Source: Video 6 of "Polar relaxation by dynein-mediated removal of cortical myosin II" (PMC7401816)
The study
The authors use live imaging of one-cell-stage C. elegans embryos to ask how the mitotic apparatus influences myosin II and the cell cortex during anaphase and cytokinesis.

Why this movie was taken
To follow the plasma membrane and myosin II at the same time in the midplane of an anaphase embryo. The embryo carries NMY-2::tagRFP-T (non-muscle myosin II) and PH(PLCδ1)::GFP (plasma membrane marker), with no RNAi or drug described. Both colours were recorded simultaneously with a two-camera spinning disk confocal, 0.77 s apart; the printed clock runs from 0.0 to 16.3 s. The view is a close-up of a small part of the cell edge. Three panels show the same field: left, PH alone in inverted grey (dark = more signal); middle, merge with PH green and myosin II magenta (overlap whitish); right, myosin II alone in inverted grey. Arrows or arrowheads in some frames were added by the authors. The sequence may be shown more than once. Scale bar 2 µm.

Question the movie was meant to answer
How do the plasma membrane and myosin II behave at the cell edge during anaphase, and how do the two signals relate to each other in space and time?

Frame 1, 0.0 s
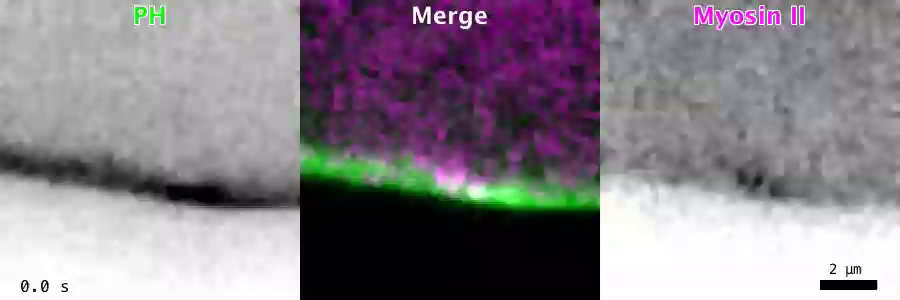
The movie shows the edge of a one-cell C. elegans embryo in anaphase, where the plasma membrane lies over a thin actomyosin cortex. PH(PLCδ1)::GFP binds PI(4,5)P2 and so marks the membrane, while NMY-2::tagRFP-T reports the motor that assembles into filaments, pulls on actin and generates cortical tension. From other work, the anaphase spindle patterns this cortex: RhoA signalling builds up contractile myosin at the equator while the poles relax, and cortically anchored dynein pulls on astral microtubules, which can draw thin membrane tubes inward, rarely in normal embryos and often once the cortex is weakened (PMC2924899). Filming both markers simultaneously tests whether cortical myosin stays with the membrane, or whether either one is displaced inward, and in what order.

At this moment the cortex carries little concentrated myosin. NMY-2 is mostly diffuse in the cytoplasm, with one cluster about 1.5 µm long on the cytoplasmic face of the membrane, made of two touching foci and a third about 0.7 µm further along. The membrane is continuous and smoothly curved, with no clear invagination, but its PH signal is strongest beside and partly overlapping the cluster. That could reflect a local fold, membrane ruffling or PI(4,5)P2 enrichment, which the midplane's resolution cannot separate. The foci are probably cortical myosin assemblies; whether they are being built, held or removed cannot be told from one frame.

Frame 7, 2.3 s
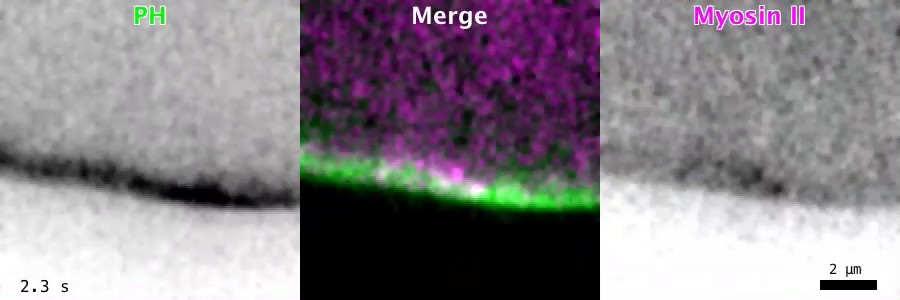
The myosin cluster holds its place along the cortex. Over 2.3 s each of its three NMY-2 foci stays within about 0.15 µm of its starting position along the membrane, and the outermost one keeps overlapping the PH signal. Free cytoplasmic myosin would diffuse away from such spots within this time, so these are probably filament assemblies bound to cortical actin, which favours the cortical focus suggested earlier. The innermost focus, the middle of the three, creeps about 0.2 µm deeper while the outermost keeps its depth. That is below the resolution and too slow to call transport, but it is the first hint that this part of the cluster is held less firmly.

By 2.3 s weaker NMY-2 signal also lies along the neighbouring membrane, making the patch look broader. This may be loosening or recruitment, but it is close to the cytoplasmic noise. The membrane remains continuous, still PH-rich beside the foci, and forms no invagination. Any pulling force here is therefore either absent or still resisted by the cortex.

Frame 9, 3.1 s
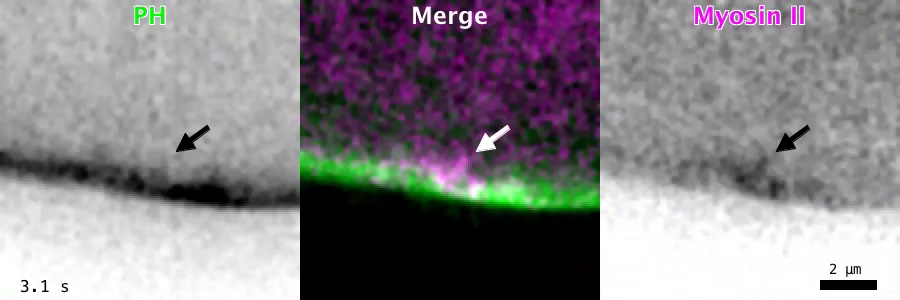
Part of the cortical myosin now reaches into the cytoplasm. Within 0.8 s the inner NMY-2 focus gives way to a short, slanted projection, marked by the authors' arrow. Its tip lies roughly a micrometre from the membrane and a few tenths of a micrometre deeper than the earlier focus, while its base stays joined to the NMY-2 on the membrane. The myosin therefore looks drawn out from the cortex rather than released as a free particle.

PH signal shows no clear matching projection, and the membrane below remains continuous and PH-rich. Myosin may be moving inward before the membrane does, or it may accompany a membrane tube too thin or PH-poor to detect. A pull from dynein on an astral microtubule, transmitted through cortical actin, could do this, but neither is labelled. Filament rearrangement, or myosin entering the focal plane, could look similar, so continued inward travel would be the stronger evidence.

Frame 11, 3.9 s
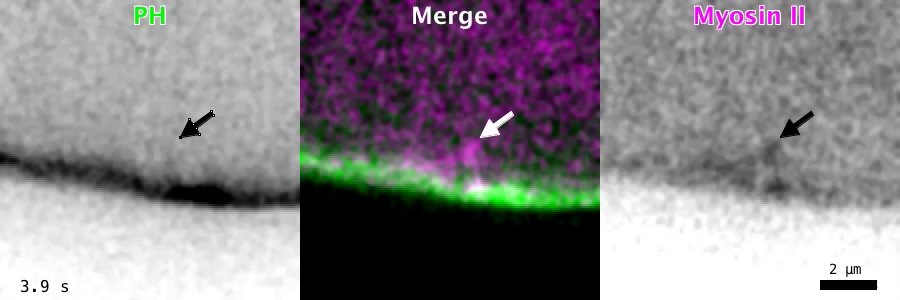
Myosin is now being taken off the cortex and drawn further into the cytoplasm, the continued inward travel that the last note wanted as stronger evidence. In 0.8 s the NMY-2 tip advances about half a micrometre, so the densest part lies roughly 1.4 µm from the middle of the membrane and the tip about 1.7 µm. In the same step NMY-2 on the cortex falls to about half where the inner foci had sat, while the outermost focus keeps most of its signal. The gain inside and the loss at the membrane fit a transfer of the same myosin better than new myosin arriving from another focal plane. The speed, about 0.7 µm/s, is like that of dynein-dependent membrane invaginations in this embryo (0.9 ± 0.7 µm/s, PMC2924899), so a pull along an astral microtubule is plausible, though neither dynein nor microtubules are labelled.

Between the patch and the focus left on the membrane NMY-2 is near cytoplasmic level, so any myosin link between them is weak. PH rises only slightly under the patch, at the edge of the noise, and does not reach it. Detectable myosin therefore still precedes clearly detectable membrane. A thin, PH-poor tube cannot be excluded.

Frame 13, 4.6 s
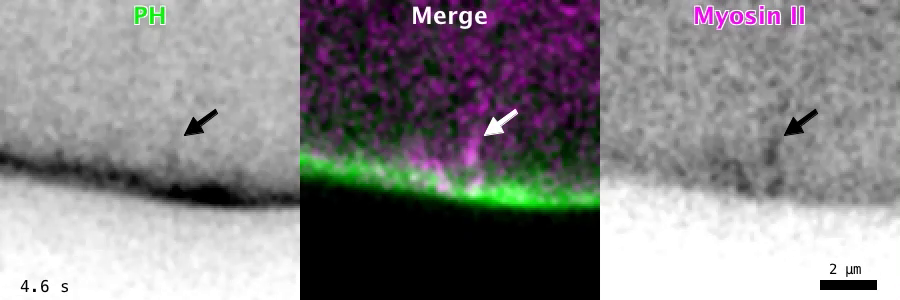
The myosin projection is lengthening slowly, and membrane now begins to follow it. The inner NMY-2 patch stretches into a narrower strand pointing into the cytoplasm, but its tip gains only a few tenths of a micrometre in 0.8 s, less than in the previous interval, and its densest part stays about 1.2 to 1.4 µm from the membrane. The assembly is therefore extending more than travelling as a unit, as expected if a pull at the tip is resisted at the base. NMY-2 left on the cortex changes little in this interval, so the main loss from the membrane came in the step before.

A short PH protrusion now rises beneath and along the lower part of the strand, where the previous frame showed almost only myosin. It is weak but stands above the random fluctuations along the rest of this cell edge, so membrane is probably being drawn into a thin tube under the myosin, about 1.5 s after the first NMY-2 projection. The detectable gap in NMY-2 below the strand is then bridged by membrane. About a micrometre along the cortex, a neighbouring NMY-2 patch becomes more distinct, without a comparable membrane protrusion.

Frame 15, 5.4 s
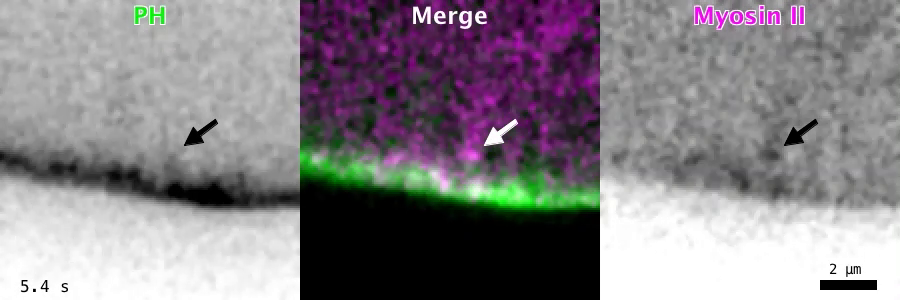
The inward stretch of myosin has stopped. The NMY-2 strand no longer reads as a distinct line; its bright part is a compact patch about 1.2 µm from the middle of the membrane, where its dense part lay 0.8 s earlier, and the authors' arrow now sits slightly closer to the cortex. A faint NMY-2 trace still reaches to about 2 µm from the membrane, so the outer part has become less ordered rather than clearly been lost. The patch has not travelled further inward. The pull may have ended or met its resistance, the distal filaments may have spread, or the strand may have tilted out of the focal plane. Lasting dynein-driven transport of this assembly is not supported so far.

The PH protrusion seen in the last frame is still there, between the patch and the membrane, at about the same strength. Its persistence supports membrane following after myosin. Along the neighbouring cortex, NMY-2 stays on the membrane and overlaps PH, with no comparable projection, so the displacement is local.

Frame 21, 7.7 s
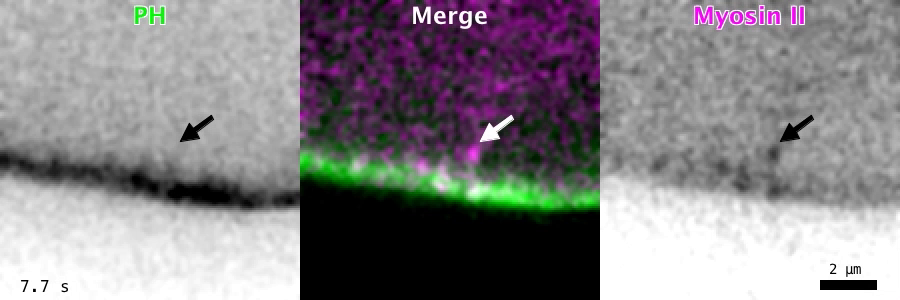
The displaced myosin persists as a compact assembly held just inside the cortex, with membrane drawn up beneath it. NMY-2 brightens by 6.2 s, forms a nearly continuous column down to a membrane focus at 7.0 s, then shrinks to a dimmer patch at 7.7 s. The patch stays 1.2 to 1.4 µm from the middle of the membrane throughout, so it is neither drifting away nor retracting, as expected if an inward pull is balanced by a tether. The recovery means that the weakening at 5.4 s was at least partly reversible, perhaps a focus change.

A thin PH protrusion joins the membrane to the underside of the patch at 6.2 s, reaches up to it at 7.0 s, and is shorter but still present at 7.7 s. It has therefore lasted about 3 s in the same place as the myosin, which makes a fine membrane tube with myosin near its end the most likely arrangement. The tube itself, with or without actin, could then be the tether that holds the myosin. Detectable myosin still came first. Dynein pulling on an astral microtubule could supply the force, but it is unlabelled.

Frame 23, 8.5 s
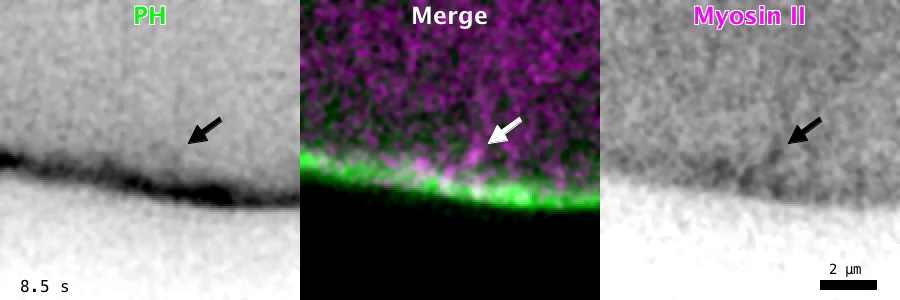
The displaced myosin is still held just inside the cortex, but the assembly is being reshaped. Over 0.8 s the compact NMY-2 patch becomes a slanted streak about a micrometre long, while its brightest part stays at almost the same depth, so it stretches or reorients without net transport inward. Its lower end now leans toward a neighbouring NMY-2 focus on the membrane and nearly joins it, where at 7.7 s it stood above the cortex directly beneath it. One explanation is that actin links this myosin to more than one cortical site and the load has shifted between them. A different part of the same assembly coming into focus could look similar.

A short PH protrusion remains under the myosin, about as strong as at 7.7 s, so the membrane still has a local inward deformation here even though the wider contour is smooth. A very faint NMY-2 trace may continue deeper into the cytoplasm, but it is at noise level and no PH signal accompanies it clearly.

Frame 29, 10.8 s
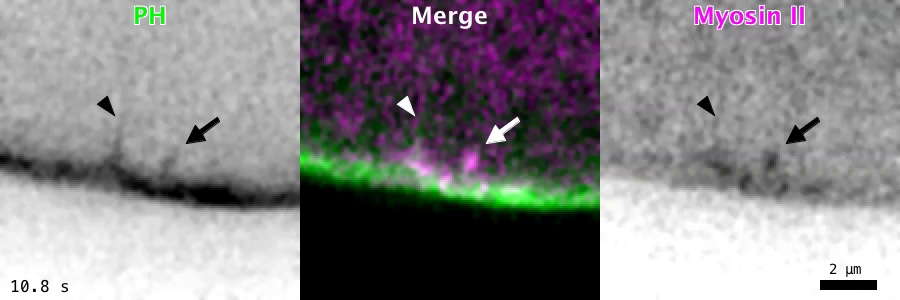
The cortex now yields at a second site, about 2 µm along the membrane from the first, and here membrane extends beyond the myosin. A local PH bump at 9.3 s becomes a thin thread by 10.1 s, and by 10.8 s the thread is distinct and reaches about 2 µm from the middle of the membrane, roughly 1.5 µm beyond the inner edge of its signal (arrowhead). Much of the rise comes within one 0.8 s step, at about a micrometre per second, the speed of dynein-dependent invaginations in this embryo (PMC2924899), though dynein and microtubules are not labelled here. NMY-2 gathers around the tube's base, overlapping PH, with little clear signal toward its tip, so myosin need not always lead. Cortical myosin may be partly dragged inward there while membrane slips through.

At the first site, NMY-2 condenses into a bright dot at 9.3 s with a PH protrusion already reaching up to it. The PH protrusion persists through 10.8 s, so membrane and myosin stay joined. Over the same time the brightest myosin settles from about 1.2 to 0.9 µm from the membrane, the first clear movement back toward the cortex.

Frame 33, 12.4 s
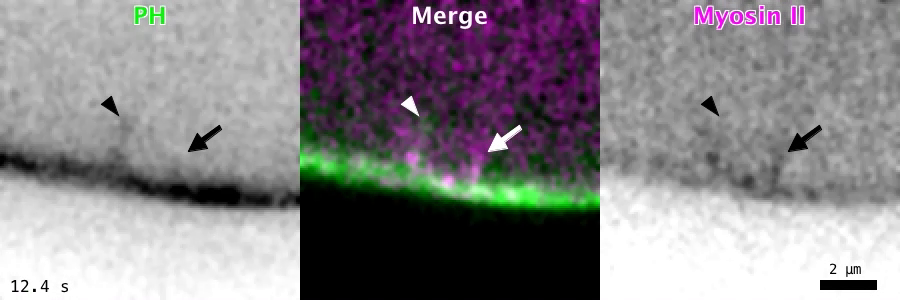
The two sites now behave differently: the membrane tube at the second site persists while the myosin at the first site settles back toward the cortex. The PH thread remains through 12.4 s with its tip still about 2 µm from the middle of the membrane. Its outer part is as clear as at 10.8 s or clearer, while its middle part weakens by 12.4 s, so the membrane in the tube may be redistributing toward its end, or the tube may be tilting through the focal plane. After its fast extension the tip has nearly stopped, as expected if the pull is balanced by membrane tension and cortical attachment. NMY-2 stays low, ending as a compact focus beside the tube's base, with no clear signal along its distal part. This strengthens the view that membrane can slip through the cortex while myosin is held back, probably by actin.

At the first site, the short PH protrusion weakens at 11.6 s and is nearly lost by 12.4 s. NMY-2 dims and becomes a slanted column whose lower end almost meets the membrane, with its arrow-marked tip a few tenths of a micrometre closer to the cortex. A weakening pull with tethered recoil fits, but filament loss or defocus could contribute.

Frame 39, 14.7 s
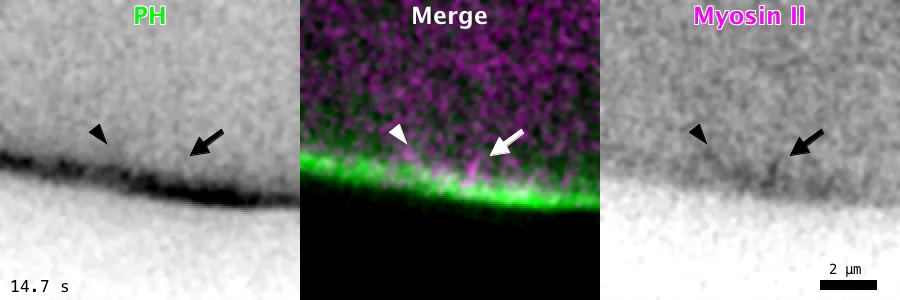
The membrane tube at the second site collapses back into the cortex, so the membrane's inward deformation is reversible within seconds. By 13.2 s the distinct PH thread is gone, leaving a low PH-rich rise whose edge (arrowhead) is roughly 0.6 µm closer to the membrane and slightly displaced along it, and this flattens further by 14.7 s. The compact NMY-2 focus beside the tube's base disperses in the same 0.8 s step. Membrane tension would retract a tube this quickly once dynein or its astral microtubule let go, and invaginations in these embryos are known to retract at about 1 µm/s (PMC2924899), although the tube leaving the focal plane could look similar.

At the first site, myosin stays attached and is reshaped again. NMY-2 condenses into a bright dot above a membrane focus at 13.2 s, stretches into a column by 13.9 s, and is a dimmer, slanted column rooted on the membrane at 14.7 s. Its tip barely moves, so the recoil suggested earlier has not clearly continued. A weak PH rise returns beneath it at 13.2 and 13.9 s and is lost in the noise by 14.7 s, so membrane is again briefly raised under the myosin before flattening.

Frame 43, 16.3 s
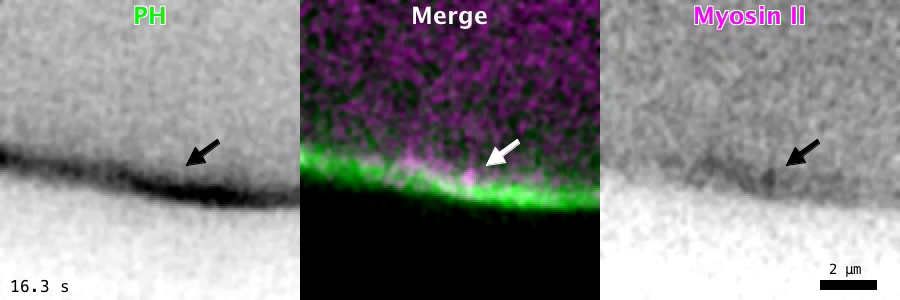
The myosin at the first site settles back onto the cortex, ending its excursion into the cytoplasm. Between 14.7 and 16.3 s the NMY-2 column shortens steadily into a compact focus touching the membrane, its tip dropping nearly half a micrometre. This supports the recoil that seemed stalled at 14.7 s. At about 0.3 µm/s it is slower than the initial extension, as expected if the inward pull fades and an elastic link, such as actin or the membrane itself, draws the myosin back, although filament loss at the tip or defocus could contribute.

The membrane is smooth at both sites, with no tube re-forming at the second. NMY-2 there is patchy at 15.5 s, then forms a broader band along the cytoplasmic face by 16.3 s. This may be cortical myosin recovering, but one frame cannot establish that.

Overall, the deformations are local, reversible and unequally shared: at one site myosin moved inward first and a short membrane protrusion followed beneath it, and at the other membrane extended well beyond the myosin. Dynein pulling remains a plausible but untested cause here.

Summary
In this anaphase embryo, a thin actomyosin cortex supports the plasma membrane, and inward forces deform both only locally and briefly. From other work, cortical dynein pulling on astral microtubules can draw membrane tubes inward (PMC2924899); neither is labelled here. At 0.0 s, NMY-2 forms a cluster of three foci on smooth membrane. From 3.1 s part of it extends into the cytoplasm, its tip reaching about 1.7 µm from the middle of the membrane by 3.9 s at roughly 0.7 µm/s, while NMY-2 on the cortex beneath drops to about half and one focus stays behind. From 4.6 s a short PH protrusion stands beneath the myosin and lasts, with varying length, until 11.6 s. The densest myosin goes no further: it stays about 1.2–1.4 µm deep until 9.3 s, is repeatedly reshaped, and settles back.

About 2 µm along the cortex, a PH bump at 9.3 s becomes a distinct tube by 10.8 s, reaching about 2 µm from the middle of the membrane, with NMY-2 mainly near its base. The tube persists until 12.4 s and is gone by 13.2 s, leaving a low rise. The first site's myosin shortens back to the membrane by 16.3 s, when both sites are smooth.

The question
The movie answers partly. At the cell edge, myosin II and membrane both make local, reversible inward excursions lasting seconds, and they share them unequally. At the first site myosin leads: its projection is visible at 3.1 s and clear at 3.9 s, whereas a clear PH protrusion appears at 4.6 s and then stays under the myosin for about 7 s. A membrane tube with myosin near its end is therefore the likeliest arrangement. At the second site PH extends beyond most detectable myosin (10.1–12.4 s), so neither marker always leads. Another movie of the set shows separate cytoplasmic particles with mainly myosin or mainly membrane, so unequal sharing is not special to this spot. This movie does not show myosin fully released into the cytoplasm; by 16.3 s the tracked assembly is back at the cortex. Two sites, one focal plane, weak signals and unlabelled microtubules and dynein leave order, generality and cause unresolved.

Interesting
1. Myosin stalls about 1.2–1.4 µm inside the cortex, then returns, which could mean that an elastic tether limits its removal. The membrane protrusion beneath it is one visible candidate and actin another. Confidence is moderate for the stall and return, low for which tether. Image actin with NMY-2 and PH in fast z-stacks, then weaken actin mildly or cut the link by laser.

2. The membrane tube outruns myosin at the second site, which could mean that membrane slips through the cortical mesh while filaments are held back. Confidence is moderate, because distal myosin may be too sparse to detect. Image PH, NMY-2 and microtubules together at higher sensitivity, with and without partial dynein depletion.

3. Cortical NMY-2 at the first site halves within one 0.8 s step, just as the patch moves inside. If repeated at many sites, such pulls could thin cortical myosin locally. Confidence is moderate for the transfer, low for any wider role. Sum NMY-2 through the full depth of many sites before and after an excursion, to separate transfer from focus change.

4. A membrane segment about 2 µm long beside the first site stays PH-rich throughout. It could be folded membrane or a PI(4,5)P2-rich domain that favours myosin anchoring or deformation. Confidence in its persistence is high, in any role low. Compare PH with a lipid-independent membrane marker, and test across many embryos whether excursions start near such segments.

